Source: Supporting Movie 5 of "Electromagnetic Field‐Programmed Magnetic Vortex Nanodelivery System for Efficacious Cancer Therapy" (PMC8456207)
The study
The authors load the drug doxorubicin (DOX) onto iron oxide nanorings about 50 nm wide, coated with a heat-sensitive polymer (DOX-PI/FVIOs), and test how electromagnetic fields of different frequencies affect drug delivery in tumour tissue and cells.

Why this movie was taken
It follows DOX inside living, doxorubicin-resistant MCF-7/ADR cells exposed to a medium-frequency field (360 kHz; 300 Oe in the methods). Cells were incubated with DOX-PI/FVIOs for 12 h and washed before exposure. Red is the fluorescence of DOX itself; blue is Hoechst, staining nuclei. Single-panel confocal view, scale bar 50 µm. The supplement gives 2-12 min of exposure and the methods one image per minute; the file has 488 frames, so real time per frame is unsure, and no clock is visible in the first or last frame. A companion movie shows particles with a non-heat-sensitive coating; identification rests on caption and file order.

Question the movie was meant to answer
Where is DOX within the cells, and does its distribution or brightness change during field exposure?

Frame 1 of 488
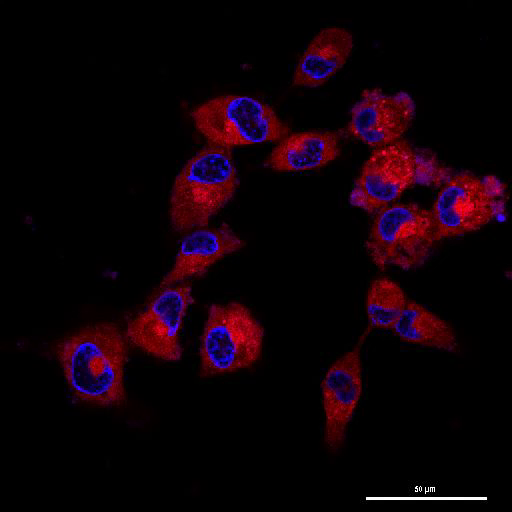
These doxorubicin-resistant MCF-7/ADR cells are holding DOX in the cytoplasm and largely out of the nucleus, where the drug would normally intercalate into DNA and block topoisomerase II. In other work, such cells resist by pumping free drug out through P-glycoprotein and trapping it in acidic vesicles. A nanocarrier enters by endocytosis instead, so its cargo bypasses the membrane pumps on the way in but must still escape the endosome and reach chromatin. The experiment asks whether a 360 kHz field, by heating the iron oxide rings and their heat-sensitive coating, frees that cargo and redistributes it.

After 12 h of uptake, every cell carries DOX as a diffuse cytoplasmic haze with fine puncta. It is often brightest in the nuclear notch, where late endosomes, lysosomes and Golgi usually gather, so carriers probably accumulate there; DOX fluorescence alone cannot separate loaded from released drug. Hoechst outlines mostly intact nuclei with little DOX signal, although DOX bound to DNA or packed on a carrier can be quenched, so dim does not mean absent. Most cells are still spread or spindle-shaped, but one cluster has coarser puncta and blebs its surface, with Hoechst signal in the blebs, suggesting those cells are already stressed or dying.

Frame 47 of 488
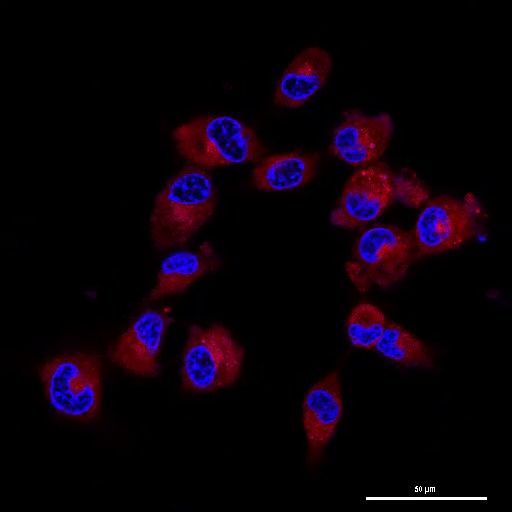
The cells still keep DOX in the cytoplasm, and no nuclear filling is visible yet. DOX does not fall steadily: it rises and dips as cell bodies broaden and shrink, then fades, ending about a third below the start, and the coarse puncta of the blebbing cluster become fewer and fainter. The swings fit a moving optical section, but at a fairly similar level nuclei and cytoplasm both end dimmer, so bleaching probably contributes; efflux or quenching cannot be excluded. Field-triggered release would more likely show as puncta dispersing into a brighter cytosol or DOX reaching chromatin, and neither appears.

Hoechst first strengthens, perhaps from continued dye binding, since resistant cells also pump Hoechst out, then drops by about a quarter in all nuclei in one frame, as expected of a detection change. The plane clearly varies: the large cell's DOX pool, earlier ringed by nucleus, now sits in an open notch, confirming it as a cytoplasmic pocket rather than nuclear drug. Blebbing stays confined to the cluster already affected.

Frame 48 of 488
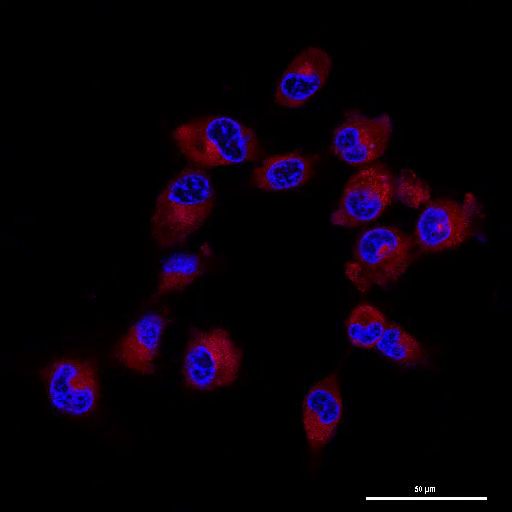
The cells still hold DOX in the cytoplasm, and this one-frame change looks more like a different slice through them than drug moving. Across the lower-left group, nuclei lose their crisp rims and dark interiors and become more evenly filled or hazy with Hoechst, as expected when the section grazes the nuclear cap, while the upper-left cells barely change. Such unequal change suggests a small focal shift or stage tilt, perhaps from thermal drift, although slight cell rounding could contribute.

The same shift probably explains why nuclear material now encloses more of the DOX pools in two blebbing cells; the drug has not clearly entered chromatin. Several coarse DOX puncta vanish or give way to finer grain. Carrier-filled endosomes could be dispersing or releasing cargo, but without a clear rise in cytosolic or nuclear DOX, vesicles leaving the plane explain it equally well. Blebbing remains limited to the stressed cluster.

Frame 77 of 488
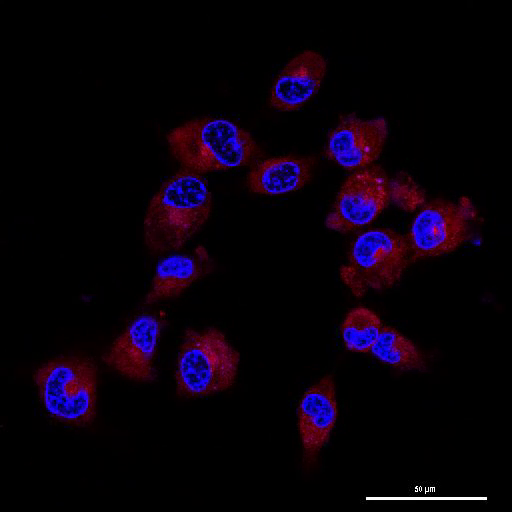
The cells have not emptied out their drug. Soon after the previous frame DOX brightens sharply again in the cytoplasm and coarse puncta of nearly every cell, most strongly in the blebbing cluster, then fades steadily to about its earlier level or slightly below. Cell shape changes with it: at the bright point the cells are broader with longer tails and several nuclei are smaller, and as DOX fades the bodies narrow and most nuclei enlarge. In the large lower-left cell the nucleus again rings the DOX pool, then opens into a notch. The section probably jumped toward the spread cell base, then moved up toward mid-nucleus. Most of the swing is therefore depth, because bleaching is irreversible. Even so, at matching levels nuclei and cytoplasm are both slightly dimmer than before, by roughly 7-20%, as slow bleaching would produce.

Nuclei still exclude DOX. A few puncta in the stressed cluster carry both DOX and Hoechst signal, perhaps acidic vesicles trapping both weak bases. Blebbing has not spread, so field-driven release remains unproven.

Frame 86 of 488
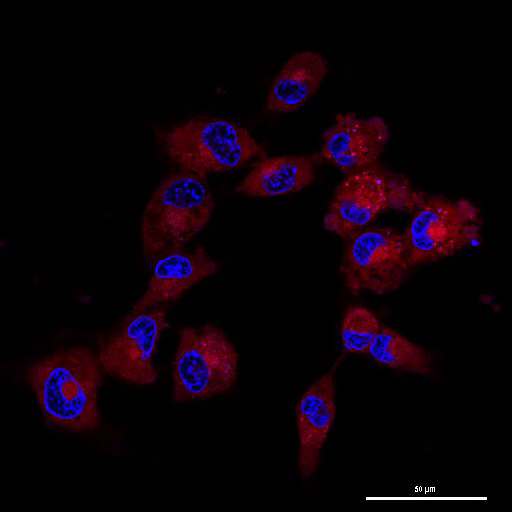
The cells still hold their DOX in cytoplasmic stores, and the apparent surge is probably the optical section returning to a lower level, not fresh release. DOX brightens abruptly just after the previous frame, then holds or fades slightly. In the same step, cell bodies broaden, tails lengthen and many nuclear profiles shrink. A thin process now links the lowest spindle cell to the pair above it, as expected near the adherent base.

The nuclear indentations support this: the large lower-left nucleus closes again around its DOX pool, while the rightmost nucleus opens from a ring into a crescent beside a bigger pool. The recovery is incomplete: at a matching low level, DOX is about 10-20% dimmer than before in both cytoplasm and nuclei, so bleaching or slow loss continues beneath the focal swings. In the last frame Hoechst falls by about 30% in every nucleus while DOX hardly changes, more likely altered detection than DNA damage.

Coarse puncta also return in the blebbing cluster, so many vesicles remain loaded. The central spindle cell shows faint DOX overlapping its nuclear edge, probably cytoplasm sharing the slice; most nuclei still exclude DOX. Blebbing has not clearly spread.

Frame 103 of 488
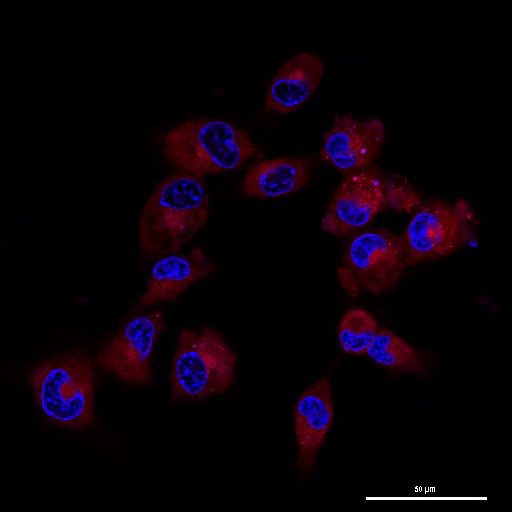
The cells keep their DOX in the cytoplasm while repeating the earlier slow fade, again with a matching change in cell and nuclear outline. Cytoplasmic DOX dims gradually in almost every cell, cell bodies and tails shrink, and many nuclei widen. The large lower-left nucleus reopens its ring into a notch, whereas the rightmost nucleus wraps further around its now smaller DOX pool. Such opposite, repeatable changes fit a section climbing from the spread base toward mid-nucleus better than drug leaving or entering nuclei, though some bleaching may add to the fade.

In the stressed cluster, many coarse puncta fade, but a few vesicles carrying both DOX and Hoechst stand out, notably in the uppermost cell. They probably entered the plane, since fresh vesicle loading would not explain the wider shape changes. A lobe beside the lowest cluster cell now appears separate; it could be a bleb cut above its attachment or one pinching off. Nuclei elsewhere still largely exclude DOX, so release remains unproven.

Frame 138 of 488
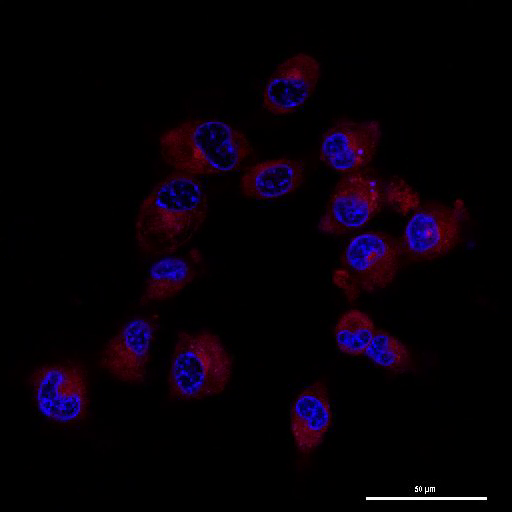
The cells again keep DOX in cytoplasmic stores. Just after the previous frame, DOX and coarse puncta brighten abruptly, mainly in the blebbing cluster, then fade slowly below the starting level. This third jump-and-fade makes the thermal drift I suggested earlier unlikely; repeated optical scans from base to top, or regular refocusing, fit better. Drug change should therefore be judged only between matching levels.

As DOX fades, the rightmost nucleus closes from a crescent around a shrinking DOX spot, and its lower cluster neighbour wraps its pool too, while the large lower-left nucleus opens wider. The enclosed DOX is probably cytoplasm in a nuclear fold, not drug bound to chromatin.

Blebs run the other way: the two detached-looking lobes become more granular and stand out as cell bodies dim, as expected of DOX-carrying protrusions above the base. Uniform bleaching or efflux would not produce that. Nuclei elsewhere largely exclude DOX, and blebbing has not clearly spread.

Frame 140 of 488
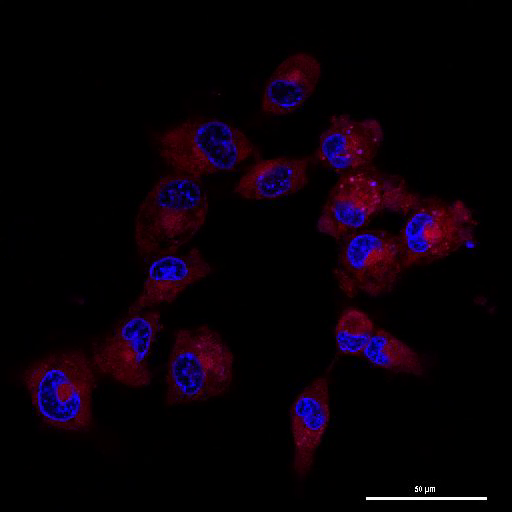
The cells still hold DOX in the cytoplasm, and the renewed brightening, strongest in the puncta of the blebbing cluster, again fits a slice nearer the adherent base rather than field-triggered release. Cell bodies broaden, tails lengthen, and the process between the lowest spindle cell and the pair above it returns. The large lower-left nucleus passes from an open notch to a near-closed ring around its DOX pool, while the rightmost nucleus opens into a crescent beside a growing pool. This passage through intermediate shapes favours a rapid focal descent; rapid nuclear remodelling in opposite directions is unlikely.

The lobe beside the lowest cluster cell dims and merges with its margin, and the upper lobe now appears joined to its neighbour, so both were probably attached blebs cut above their bases. More vesicles with DOX and Hoechst signal appear in the uppermost cluster cell, so they span several depths. A small Hoechst-bright body sharpens outside the rightmost cell, possibly a fragment from a dying cell. Nuclei still largely exclude DOX.

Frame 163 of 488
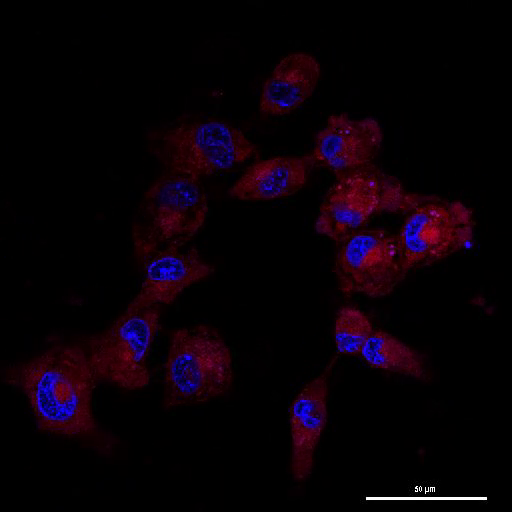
The cells still keep DOX in cytoplasmic stores, and the section now seems to lie closer to their adherent base than before. It probably descends a little, climbs back, then drops further. The large lower-left cell extends thin, faint skirts on both sides. Several nuclei shrink, lose crisp rims and fill with Hoechst speckle, most clearly in the upper-left cells, as expected when the slice grazes the nuclear underside.

DOX looks dim for such a low level, although the rightmost cell's perinuclear pool stays bright and broad. At comparably low slices early in the movie, cytoplasm and nuclei were both about twice as bright. A loss shared equally by both compartments is what cumulative bleaching would give; efflux should first empty the cytoplasm, and delivery would raise the nucleus, which remains about half as bright as the cytoplasm beside it. Real drug loss cannot be excluded. A few vesicles with DOX and Hoechst signal appear beside the lower and rightmost cluster cells, probably entering the plane. Nuclei still largely exclude DOX, and blebbing has not spread.

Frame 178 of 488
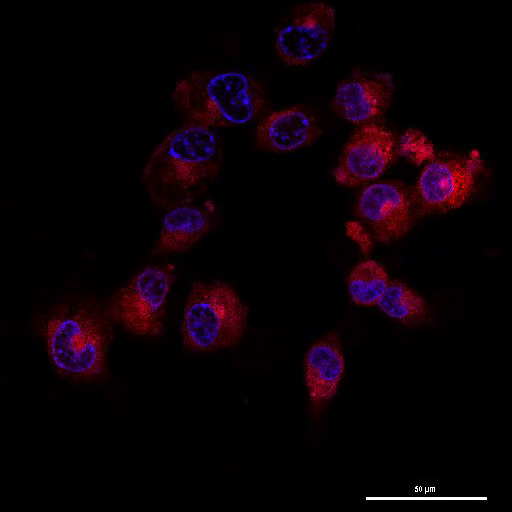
The nuclei now contain DOX, the first clear sign of the drug reaching its target. Just after the previous frame nuclear DOX rises in all fourteen cells, about threefold at a matching section, while nearby cytoplasm rises only about 1.5-fold. Typical nuclei go from about 0.4 times as bright as their surrounding cytoplasm to about equal. Nuclei also brighten more than cytoplasm that had been equally bright, so higher gain alone cannot explain it. The upper-left nuclei gain least and stay darker than their cytoplasm, yet DOX now marks their rims and Hoechst-bright chromatin spots, as DNA binding would.

Timing is the weak point: the change takes one frame, with an 18 µm field shift, grainier DOX and Hoechst halved. A new acquisition probably starts here, so the drug may have entered during an unrecorded gap; spectral overlap or a thicker section could add to it.

The stores are not emptied, since perinuclear pools and cluster puncta brighten too. DOX then fades as the section probably climbs: the rightmost nucleus closes around its pool and the large lower-left nucleus is briefly grazed. DOX-rich lobes persist around the cluster, fitting raised blebs or shed fragments.

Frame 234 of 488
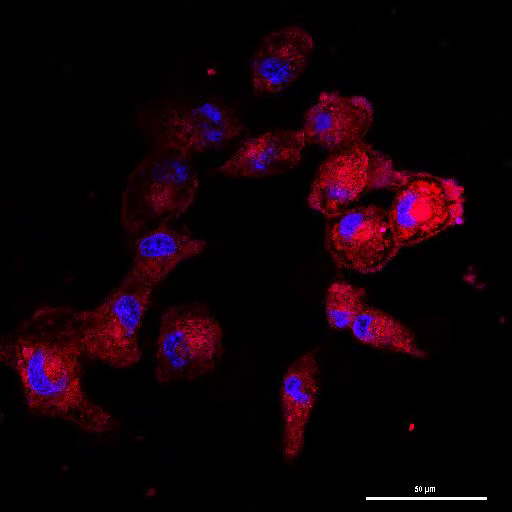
The nuclei keep the DOX they gained. The mixed nuclear haze clears only because Hoechst roughly doubles at a matching section; nuclear DOX itself changes by about a tenth and still follows rims and Hoechst-bright spots in the upper-left cells. The drug therefore has not left chromatin. Continued Hoechst binding or a detection change could explain that dye's gradual rise. Cytoplasmic DOX rises about a third, so nuclei are now slightly dimmer than the cytoplasm around them; fresh release or a different slice could do this.

DOX first brightens in the stressed cluster, then softens as the rightmost nucleus partly closes around its pool, repeating the climbing-slice pattern. Then cells broaden, tails and skirts appear, the raised lobe beside the lower cluster cell vanishes, and specks appear between cells, probably debris on the substrate. The upper-left nuclei break into Hoechst patches, as expected of a slice grazing their undersides; apoptotic fragmentation in so many cells at once is unlikely.

In the cluster, DOX looks finer and more even, and dark curved bands run inside two cell margins. These may be basal folds or drug-poor cortex. Release into the cytosol would also look more even, but the simultaneous depth change prevents attributing it to the field.

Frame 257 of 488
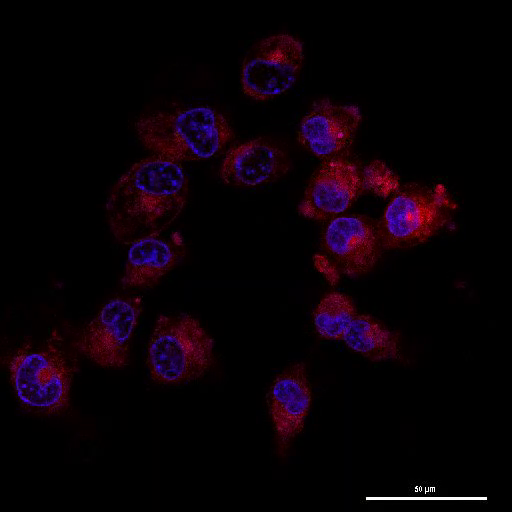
The nuclei hold on to DOX better than the cytoplasm does. In one frame, just after the previous one, DOX halves across the cells as skirts and tails vanish and the patchy upper-left nuclei become broad, intact outlines. That fits a climb of the section, with a small sideways shift suggesting altered acquisition too, and argues further against apoptotic fragmentation. At a matching section, nuclear DOX is about a fifth below its earlier level while cytoplasmic DOX is down about a third. Drug bound in the nucleus would persist this way, although bleaching and efflux from the cytoplasm cannot be separated.

The dark bands inside the cluster margins also disappear, so they were probably basal structures. The rightmost nucleus closes almost completely over its DOX pool, then partly reopens, while DOX-rich lobes reappear beside the cluster, fitting raised blebs.

DOX then recovers modestly over several frames as the section probably drops. In the last frame Hoechst alone falls by about 40% in every nucleus while DOX stays put, so detection changed; drug displacing the dye should have changed DOX or come on gradually. Cluster nuclei look smaller and more evenly Hoechst-filled than the upper-left ones, perhaps from chromatin stress or a slice nearer their caps.

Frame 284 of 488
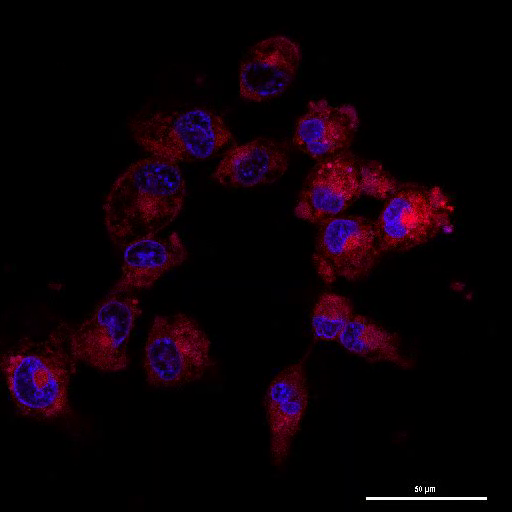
The cells still hold DOX in cytoplasmic stores and in their nuclei, and cytoplasmic DOX now brightens over many frames instead of in one jump. This is the pattern expected from gradual field-triggered release, but the section is probably also descending. Tails lengthen, the process from the lowest spindle cell to the pair above returns, and that cell's nucleus separates into two profiles, probably lobes cut below their bridge. The large lower-left nucleus closes further around its DOX pool, while the rightmost opens into a crescent. The slow descent weakens my idea of a regular base-to-top scan with abrupt resets.

In the stressed cluster, coarse puncta stand out midway, then partly soften as the rightmost perinuclear pool becomes broader and brighter. A richer vesicle layer entering the plane could do this; carriers unloading and unquenching DOX cannot be excluded. The lower lobe dims toward its cell margin, again fitting a raised bleb. Nuclear DOX rises only in step with the cytoplasm. Nuclei are about as bright as the cytoplasm beside them in the cluster and lower cells and darker in the upper-left cells, so no further delivery is evident here.

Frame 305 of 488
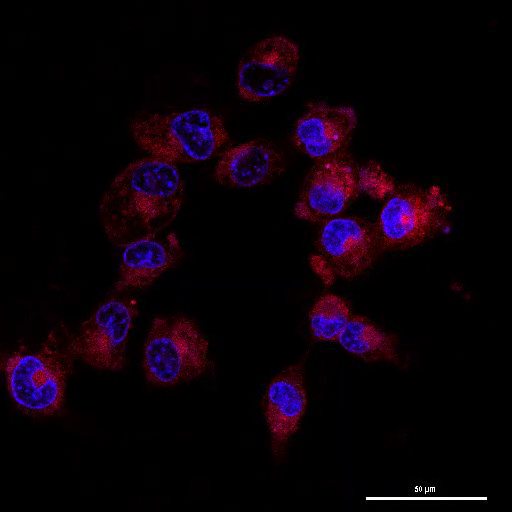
The cells still hold DOX in cytoplasmic stores and nuclei, and the gradual brightening I described last time now reverses, which weakens release from carriers as its cause. DOX fades by about a tenth over many frames, equally in nuclei and cytoplasm and visibly in the rightmost cell's perinuclear pool, while nuclear profiles widen and tails shorten. Drug moving from carrier to chromatin would make the two compartments diverge. The section is probably climbing again, although bleaching could add to the loss. Hoechst steps up by about a third in one frame at the start while DOX stays level, again as detection would.

The nuclei support the climb: the lowest spindle cell's two profiles join into one bilobed nucleus, confirming the bridge I proposed, and the middle cluster cell's split nucleus becomes a single rounded outline. The rightmost nucleus closes around its DOX spot as the large lower-left nucleus opens into a notch.

Lobes beside the cluster stay DOX-rich and granular as cell bodies dim, again fitting raised blebs. A vesicle with DOX and Hoechst signal appears beside the uppermost cluster nucleus, probably entering the plane. Blebbing has not spread.

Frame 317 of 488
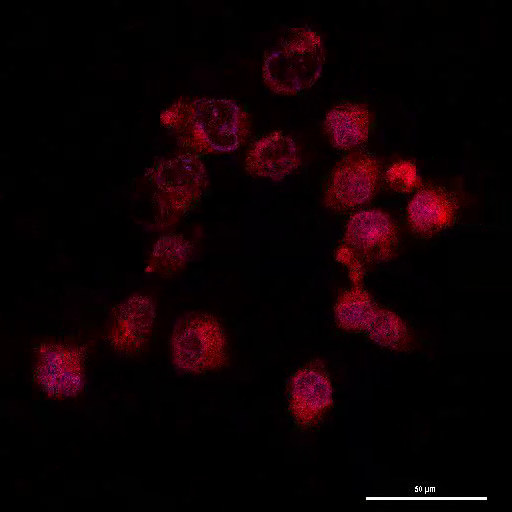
The nuclei now gain DOX sharply for a second time, the strongest sign yet of delivery. Just after the previous frame, at a closely matching section, nuclear DOX rises about threefold in all fourteen cells measured while cytoplasm rises about twofold. Nuclei brighten more than cytoplasm that had been equally bright, so neither depth nor gain alone explains it. Cluster and lower nuclei become brighter than the cytoplasm around them; the upper-left nuclei also brighten threefold or more, with DOX on their rims and Hoechst-bright spots. Field-released DOX binding chromatin would give this pattern.

The step comes in one frame with a 24 µm field shift, much grainier DOX and Hoechst halved, so a new acquisition probably begins and the drug may have moved in an unrecorded gap. Displacement or quenching by DOX could contribute to the Hoechst fall, but detection alone has caused such steps before.

Afterwards DOX fades as tails vanish and profiles shrink, probably another climb toward the cell tops, while raised DOX-rich lobes stay bright and nuclei dim less than the cytoplasm around them. Smaller, rounder outlines could include some cell rounding, but slicing near the caps explains them too.

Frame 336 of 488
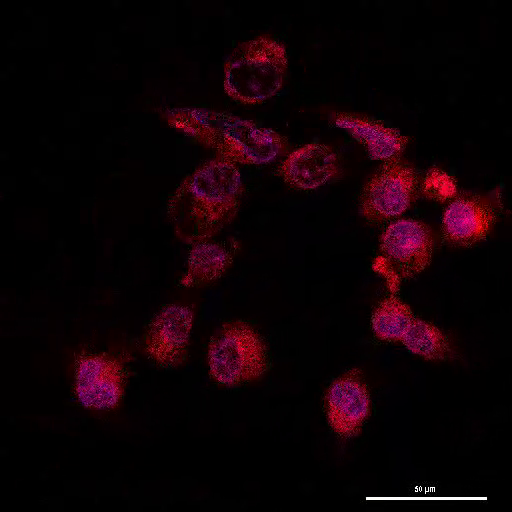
The nuclei keep their DOX while the section moves through the cells. It first climbs further, until the lower-left cells almost vanish, then drops to the base, where DOX, tails and the spindle-to-pair process return together before fading over a slower climb. This recovery argues against efflux or death.

At lower levels a bright DOX pool separates from each Hoechst-filled nucleus, but the nuclei themselves stay DOX-filled at every depth, in most cells at least as bright as the cytoplasm around them. Overlying cytoplasm exaggerates this near the cell tops, yet it cannot explain DOX that follows Hoechst texture inside the nucleus. Upper-left nuclei look darker in their interiors, but their rims and chromatin spots carry DOX, so delivery is uneven rather than absent there.

The rightmost cell shows DOX-rich knobs along its outer margin only near the base, probably low blebs or fragments; new blebbing is possible. Two upper cells finally look stretched, but cells above and below shift by different amounts, so the stage probably moved mid-scan; they did not elongate.

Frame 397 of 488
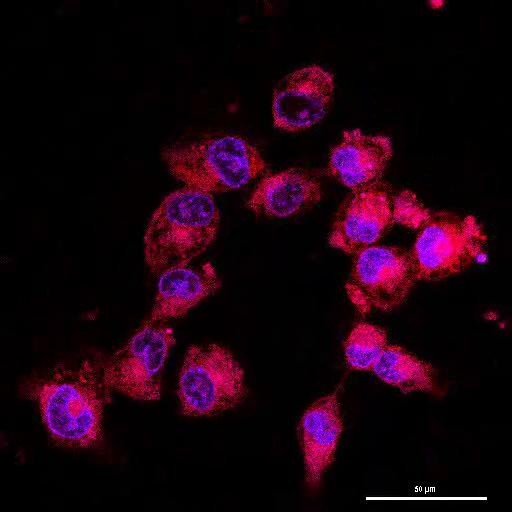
The cells now hold DOX in both nucleus and cytoplasm, and the nuclear share persists. DOX brightens as tails and the spindle-to-pair process return and dims as they shorten, several times over. In one of these dips Hoechst jumps by about 60% in a single frame while nuclear DOX stays level, so the sharper nuclear rims come from a detection change; DOX has not left chromatin. A signal in the Hoechst channel now also tints cytoplasm and blebs, as higher sensitivity would produce.

At matching sections nuclear DOX later changes by less than a tenth, while cytoplasmic DOX rises by about a quarter, perhaps from depth or continued release. The nuclei of the cluster, the pair and the lowest spindle cell stay brighter than the cytoplasm around them; those at the upper left are nearer equal.

The two stretched cells regain compact outlines, confirming a scan artefact, and the lower-left nucleus closes around its pool late on. The rightmost cell's marginal knobs persist through several depths, correcting my base-only description. A similar knob persists on one left-chain cell, so blebbing may extend beyond the cluster, though its onset is uncertain.

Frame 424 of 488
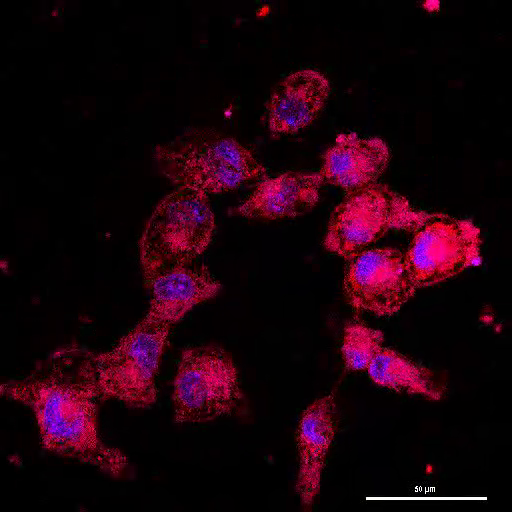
The cells hold DOX in nucleus and cytoplasm and remain attached and spread, so the smaller, rounder outlines seen earlier were mostly slices above the base. DOX first dims slightly as tails shorten and the lowest spindle cell's nucleus widens, then returns as the section apparently descends, with the largest change last. A brief glow of the whole background, cell-free areas included, lasts two frames and is not drug. The large lower-left cell then shows broad skirts and long arms, specks appear on the substrate, and the upper-left nuclei become small and patchy, as when their undersides are grazed.

In the stressed cluster, the dark bands inside the margins return with this level, supporting basal folds or drug-poor cortex. The lower lobe merges into its cell, while the rightmost cell's knobs persist, fitting true blebs. The left-chain cell's knob becomes part of a pointed, spread edge, so I was probably wrong to suggest blebbing there.

Nuclear DOX stays high as Hoechst weakens with the slice leaving the nuclei. At this level perinuclear cytoplasm shares the section, so these frames cannot show whether more drug has entered; they do show that none has obviously left.

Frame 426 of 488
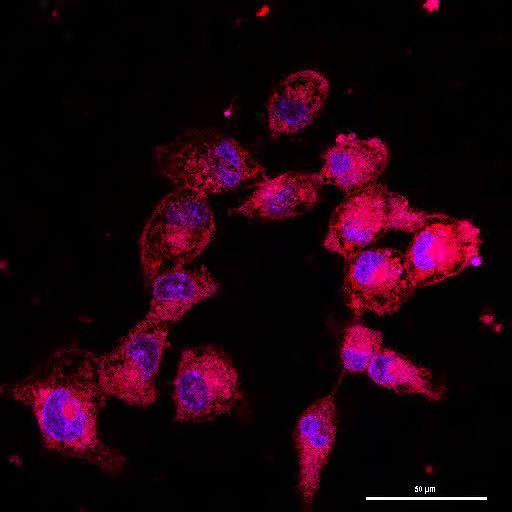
The cells still hold DOX in cytoplasm and nuclei, and this brief dip and recovery, much stronger in Hoechst than in DOX, probably reflects the section dropping below most nuclei, then climbing above its previous level. At the dip, cells keep their broad outlines while several upper-left nuclei almost vanish and the others shrink to patches. The rightmost cell's perinuclear DOX pool stays bright throughout. Efflux or nuclear breakdown would not reverse so completely in one frame.

On recovery, the large lower-left cell loses much of its skirt and arms, and its nucleus becomes a full ring around a compact DOX pool. The lowest spindle nucleus regains its bilobed outline. The lower-left nucleus therefore looks patchy at its underside, ringed just above and, from earlier notes, notched higher still, as expected of a folded nucleus holding a cytoplasmic pocket.

Hoechst now separates more clearly from the brightest DOX pools in the lower and rightmost cluster nuclei, so some of the recent overlap was shared cytoplasm. The nuclei themselves still carry DOX, so this neither adds to nor removes the evidence for delivery.

